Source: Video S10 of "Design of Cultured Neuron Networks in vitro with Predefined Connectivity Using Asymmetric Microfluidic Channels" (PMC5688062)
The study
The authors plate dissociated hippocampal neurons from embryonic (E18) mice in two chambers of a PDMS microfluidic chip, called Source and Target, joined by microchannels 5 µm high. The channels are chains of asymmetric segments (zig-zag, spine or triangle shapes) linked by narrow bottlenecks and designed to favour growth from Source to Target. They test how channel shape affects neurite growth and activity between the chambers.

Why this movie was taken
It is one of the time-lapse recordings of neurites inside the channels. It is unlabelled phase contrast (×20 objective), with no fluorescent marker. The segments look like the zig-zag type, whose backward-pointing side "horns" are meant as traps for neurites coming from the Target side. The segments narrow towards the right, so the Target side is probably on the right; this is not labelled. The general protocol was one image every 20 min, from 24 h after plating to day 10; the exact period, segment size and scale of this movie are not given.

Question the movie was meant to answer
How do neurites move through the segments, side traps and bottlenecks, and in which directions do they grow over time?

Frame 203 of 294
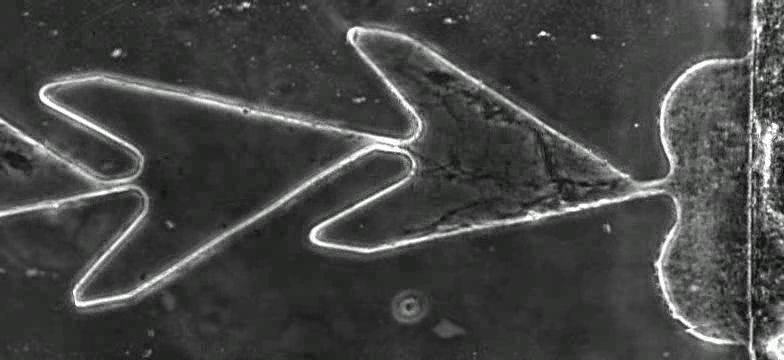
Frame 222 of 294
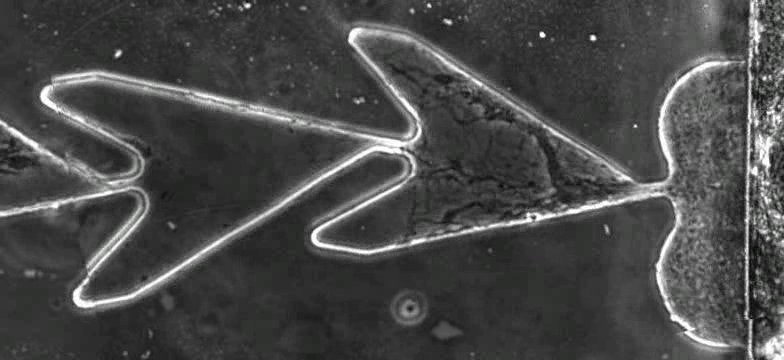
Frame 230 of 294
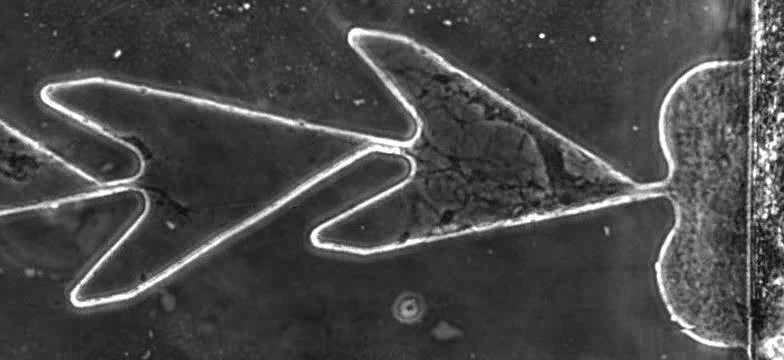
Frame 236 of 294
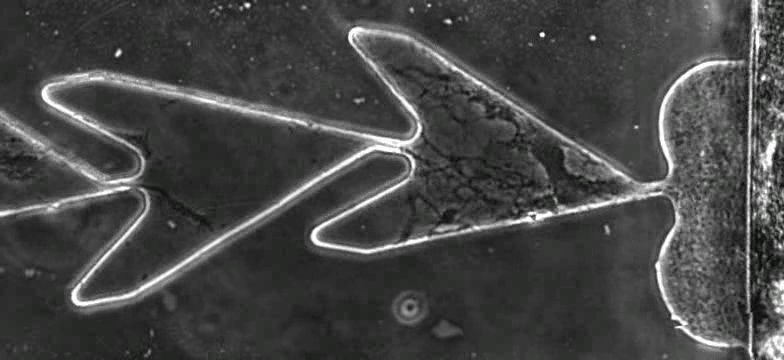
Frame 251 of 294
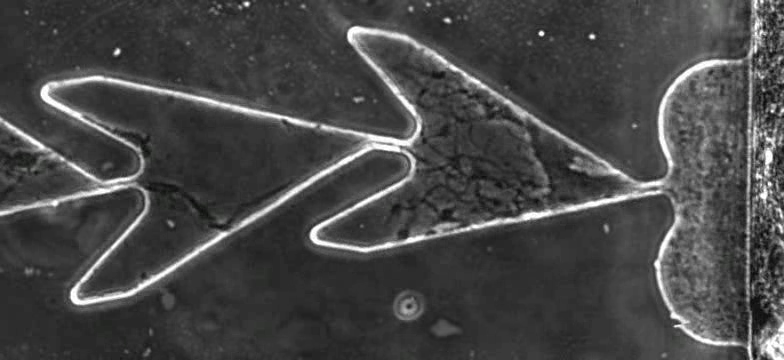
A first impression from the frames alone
A thin sheet splits along a line first read as a neurite, then retracts to leave a scalloped margin and an isolated remnant. Seen: the dark kinked line of about frames 193–210 broadens into an even band as dark as empty floor, with pale sharp-edged areas on either side. The vestibule-side patch shrinks, while the far margin stays scalloped and hardly moves. Inference: a contractile cell sheet, probably glial or a fused lamella, was torn or detached along a weak line and pulled back to adhesion points, which would give the scallops. The background does not mention non-neurite sheets in the channels. A sheet could act as an alternative substrate and weaken the effect of wall geometry.

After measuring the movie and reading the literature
Neurite mat opens a gap beside one chamber
In one filmed channel, a mat of neurites and pale material opened along a thick dark bundle, and the part nearest the chamber was then largely cleared while the far part stayed; what tore or removed it is unknown.

This is one event in one channel segment. Nothing in the movie identifies the cell type or the force, and the test for bare floor is only partly passed; both limit what follows.

The segment beside the vestibule fills with dark neurites, mainly from the right-hand bottleneck. At frames 152-192 a dark line behaves as a neurite bundle: two arms join at a Y-shaped vertex that climbs until one thick fascicle remains.

The line later widens. It is 8 px at frame 218, 12 at 228, 20 at 232 and about 30 at 247-251, perhaps 3 to 13 µm if the legend's 100 µm segment sets the scale. The pale patch on the vestibule side becomes an island and is fragments by about frames 266-278. Drift and repeated frames do not explain this.

The first reader's description needs three changes. The opening band is darker than empty floor, not equal to it. The far margin retreats about 13 px and partly returns. And fibres between bottleneck and gap fade as well: texture there falls from 0.36 to 0.15 while distal texture doubles, though the fall began before the split.

Is the band bare floor? Floor plus halo fits at frames 226-228 and 258-262. At 230-240 the band is at least 0.1 darker than predicted, and the floor reference itself stepped up at frames 37-45. A flat process or thin residue that later cleared is therefore a serious rival.

The most economical account, at about 0.5, is slow loss of the entrance part of a mixed mat of neurites and pale material, beginning along an existing bundle. Retraction, detachment, degeneration and clearance are not separated. By the general 20-minute interval the opening takes hours, so fast elastic tearing is unlikely. A glial sheet remains possible.

No comparable gap was seen in 5 of 5 other movies viewed, two of which appear to be the same channel. An automatic loss test did not discriminate between movies.

The paper does not report it: Figures 2 to 5 and both supplements show or plot growth, traps, angles, activity and neuronal staining. The nearest opened work describes axon zippering, coarsening and final network collapse in olfactory cultures; hole opening in a muscle layer is the mechanical analogue. What is left as new is the setting, seen once. Membrane, tubulin and GFAP labelling of the gap would decide.

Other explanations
(a) A contractile glial or fused-lamella sheet torn along a weak line (first reader), about 0.2. For: pale continuous area, scalloped rim, shrinking island, cell-like bodies at the upper wall. Against: no nucleus or cell outline in the pale area; the inner sheet is only faintly pale (1.03-1.08 of PDMS at frames 200-236 against 0.95-0.99 at frames 45-120); neurites are lost too. Untested: GFAP, membrane dye, blebbistatin. (b) The dark band is a flat process or flattened bundle that spreads and then thins, about 0.2 (raised). For: it starts as a bundle, and at 230-240 it is darker than floor plus halo, more so if the later floor level is right. Against: it ends within the floor range. (c) Pale areas are only halos, about 0.05: the island stays bright when adjacent fibres are gone; bright rims may be partly halo. (d) Focus, drift or compression, about 0.05: checks speak against it, but the brightness step at frames 37-45 is unexplained.

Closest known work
Nearest opened: PMC5478281 (passages): olfactory axons zipper, the network coarsens, and a final stage is growth-cone retraction and network collapse. Same: zippering, coarsening, later loss. Differs: olfactory explants on an open substrate; no gap along a bundle and no pale island in the passages read. PMC10008632 (passages): a contractile smooth-muscle layer opens a hole, retracts and tears, tissue speed peaking about 150 µm/h. Differs: cell type; ours opens about 1 µm/h by inferred scale. Abstracts only, not opened: PMC3167843 (epithelial sheet retracts), PMC13172567 (astrocytes enter device compartments), PMC3178637 (hippocampal glia disrupt patterns). Left as new: only the setting, a proximal gap in a hippocampal trap channel with the distal mat surviving to the last frame, seen once.

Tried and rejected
Against my reading: core darker than predicted at 230-240; floor reference steps at frames 37-45; the same model over-predicts darkness after about 268 and does not scale with rim brightness, and it cannot tell a narrow neurite from a narrow gap; pale-pixel count rebounds at 258-264; proximal texture falls before the gap; the far margin partly comes back; the automatic loss test fires in 4 of 5 other movies. Vestibule texture also falls early (0.42 at frame 100, 0.25 at 190), so decline of the neighbouring culture is possible but untimed. Rejected: drift and repeated frames, pure halo for the island. Not run: a kymograph gap measurement in other movies, since viewing found no candidate gap.

